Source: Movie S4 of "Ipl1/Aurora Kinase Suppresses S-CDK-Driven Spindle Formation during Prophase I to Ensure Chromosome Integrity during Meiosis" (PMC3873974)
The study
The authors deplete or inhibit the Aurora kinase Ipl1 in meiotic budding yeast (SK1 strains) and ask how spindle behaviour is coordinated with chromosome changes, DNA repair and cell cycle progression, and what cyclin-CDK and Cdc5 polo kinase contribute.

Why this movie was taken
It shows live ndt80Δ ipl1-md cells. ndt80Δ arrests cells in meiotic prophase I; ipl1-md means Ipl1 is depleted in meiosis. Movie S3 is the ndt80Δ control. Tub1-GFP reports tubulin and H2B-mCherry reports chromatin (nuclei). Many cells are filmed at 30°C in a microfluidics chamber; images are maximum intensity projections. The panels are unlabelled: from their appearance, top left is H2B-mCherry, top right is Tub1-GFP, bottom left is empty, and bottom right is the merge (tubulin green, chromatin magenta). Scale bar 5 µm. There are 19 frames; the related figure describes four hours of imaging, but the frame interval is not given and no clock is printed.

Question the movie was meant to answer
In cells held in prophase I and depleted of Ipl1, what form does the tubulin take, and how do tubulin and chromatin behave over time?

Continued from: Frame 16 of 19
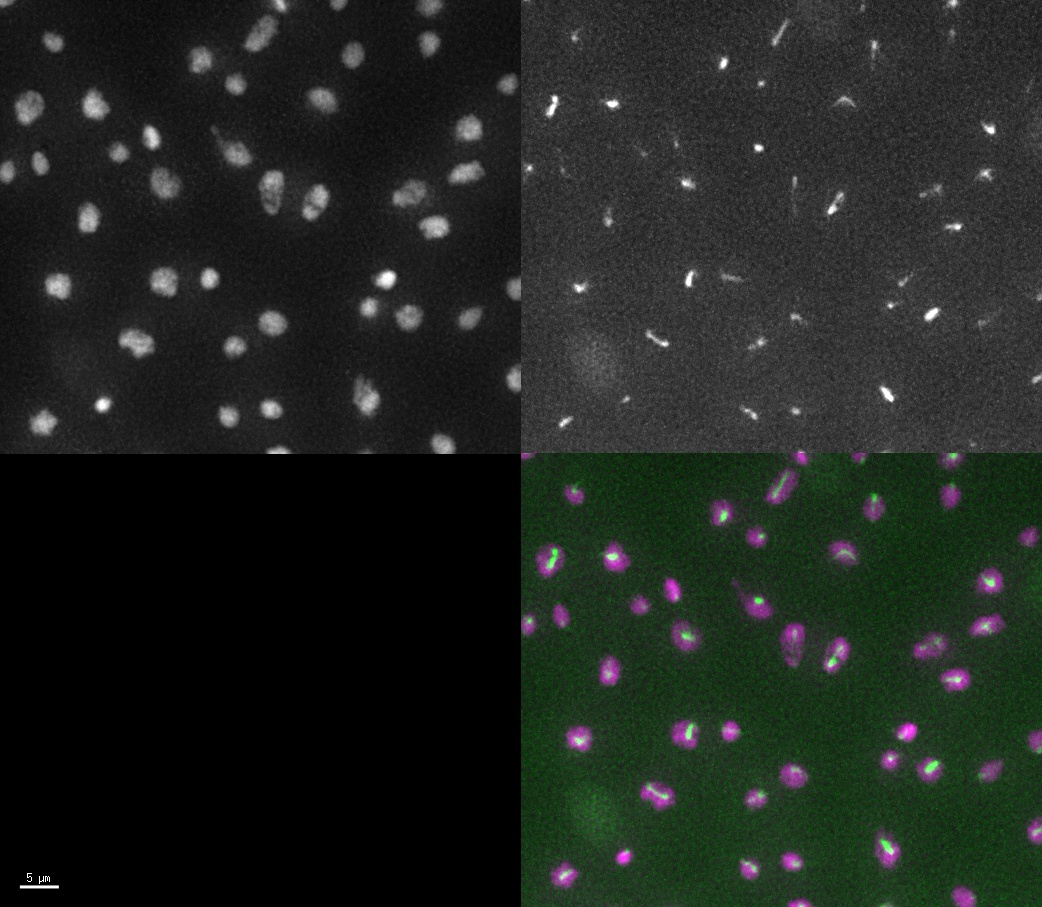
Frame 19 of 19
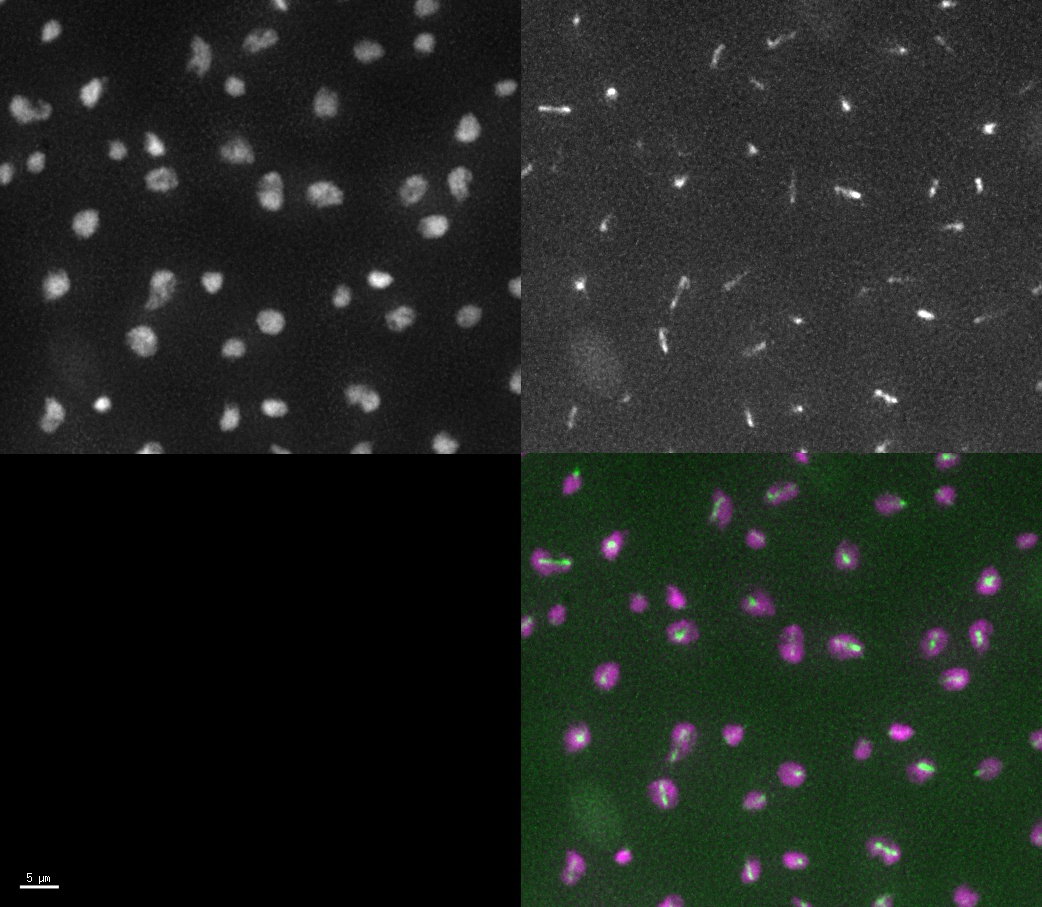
The spindles are still cycling at the end of the movie, and the newest one is still growing. The cell that had just opened its single focus lengthens its bar steadily to just over 4 µm, and its chromatin becomes bilobed but stays connected. A second cell that had kept a single focus also showed a short bar for part of this interval, so poles are probably still separating for the first time in some cells.

Extension can be much faster in older spindles. One cell's short, bright Tub1-GFP bar becomes a roughly 4 µm array in the last frame interval, drawing the chromatin into a taper along it; the array looks forked at one end, which could be a cytoplasmic microtubule or an extra pole. Another shortens to a focus, then springs back to about 3.5 µm, although brief end-on tilt could mimic that collapse.

The coupling is loose: one spindle of about 3 µm swings to a new orientation while its lobed nucleus rounds up, so spindle length alone does not set nuclear shape. The single-focus nucleus retracts its tail, so that deformation was also reversible.

No spindle completes anaphase and no chromatin mass divides. In the ndt80Δ control movie, tubulin stays as single foci throughout, so Ipl1 is needed to restrain pole separation in prophase I, in line with other work (PMC5487077, PMC5733479). Sustained elongation and segregation probably need Ndt80-dependent functions.

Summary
Spindle pole bodies sit in an intact nuclear envelope. Normally, duplicated poles stay together in prophase I until Ndt80-dependent genes drive exit. In these ndt80Δ, Ipl1-depleted cells, many poles had apparently separated by frame 1: about a dozen nuclei carried Tub1-GFP bars of roughly 2–4 µm, while others kept single foci. By frame 4, one spindle neared 6 µm and drew its chromatin into a taper; by frame 5 it had shortened and the nucleus had rounded. Other spindles lengthened, bent, rotated, collapsed and re-extended out of step with one another, so the number of long arrays fluctuated without a lasting trend. One spindle stayed collapsed in frames 10–14, then sprang to about 4 µm in one interval. One cell held a single focus until about frame 14, then built a bar that lengthened to just over 4 µm by frame 19, so pole separation was still starting late. Sliding of overlapping microtubules probably pushes the poles apart, and failing overlaps probably let them return. H2B-mCherry masses became tapered or bilobed and often recovered, but none divided. One cell apparently died: its chromatin condensed by frame 3, its tubulin was diffuse by frame 4 and its H2B-mCherry was gone by frame 7. No frame interval is given; if the movie spans the described four hours, this behaviour continued throughout.

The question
Many Ipl1-depleted cells form short bipolar spindles, usually 2–4 µm, rather than keeping only a single tubulin focus. These spindles are dynamic: they extend, collapse and re-form, while chromatin stretches and rounds without segregating. Frame 1 shows the forms; frames 4–5 show reversible extension; frames 7–13 show long bars becoming compact; frames 14–19 show re-extension and a new spindle opening from a focus. In the ndt80Δ control, Movie S3, tubulin stays as single foci: none of about 37 arrays per sampled frame exceeds 2.5 µm, whereas 3–9 of 21–24 large nuclei do so in each frame here. The comparison supports a need for Ipl1 in restraining pole separation, which other work also reports (PMC5487077, PMC5733479). Individual cycles are less certain, because projection can make a tilted spindle look collapsed and poles are not marked.

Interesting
First, some collapsing arrays bunch tubulin toward one end before becoming a focus (frame 9). One pole may lose its overlap or grip first. A few arrays also look forked (frames 17 and 19); poles can reduplicate in ipl1 ndt80Δ cells (PMC5487077), but cytoplasmic microtubules could look the same. Confidence is low to moderate, given tilt; fast three-dimensional imaging of Spc42 with Tub1, with and without kinesin-5 inhibition, would test both.

Second, chromatin follows the spindle, but imperfectly. When a spindle is long and its nucleus elongated, their axes almost always agree (within 30° in 98% of cases), and within cells the nucleus tends to elongate as the spindle does (rank correlation about 0.6, part of which tilt could produce). Yet control nuclei without spindles are also lobed and irregular, so lobes alone do not show spindle force. Elongation could come from poles pushing the envelope or from kinetochores still attached to microtubules. I am confident of the alignment, not the cause. Imaging Mtw1 or Ndc80 with an envelope marker, then disrupting kinetochores, would separate these.

Third, a nucleus with a single tubulin focus curled and then extended and retracted a chromatin tail (frames 15–17), and control nuclei make similar protrusions. This suggests a spindle-independent force, probably actin acting through telomeres, as in PMC8656277. Confidence is moderate; latrunculin treatment or ndj1Δ or csm4Δ should abolish it.

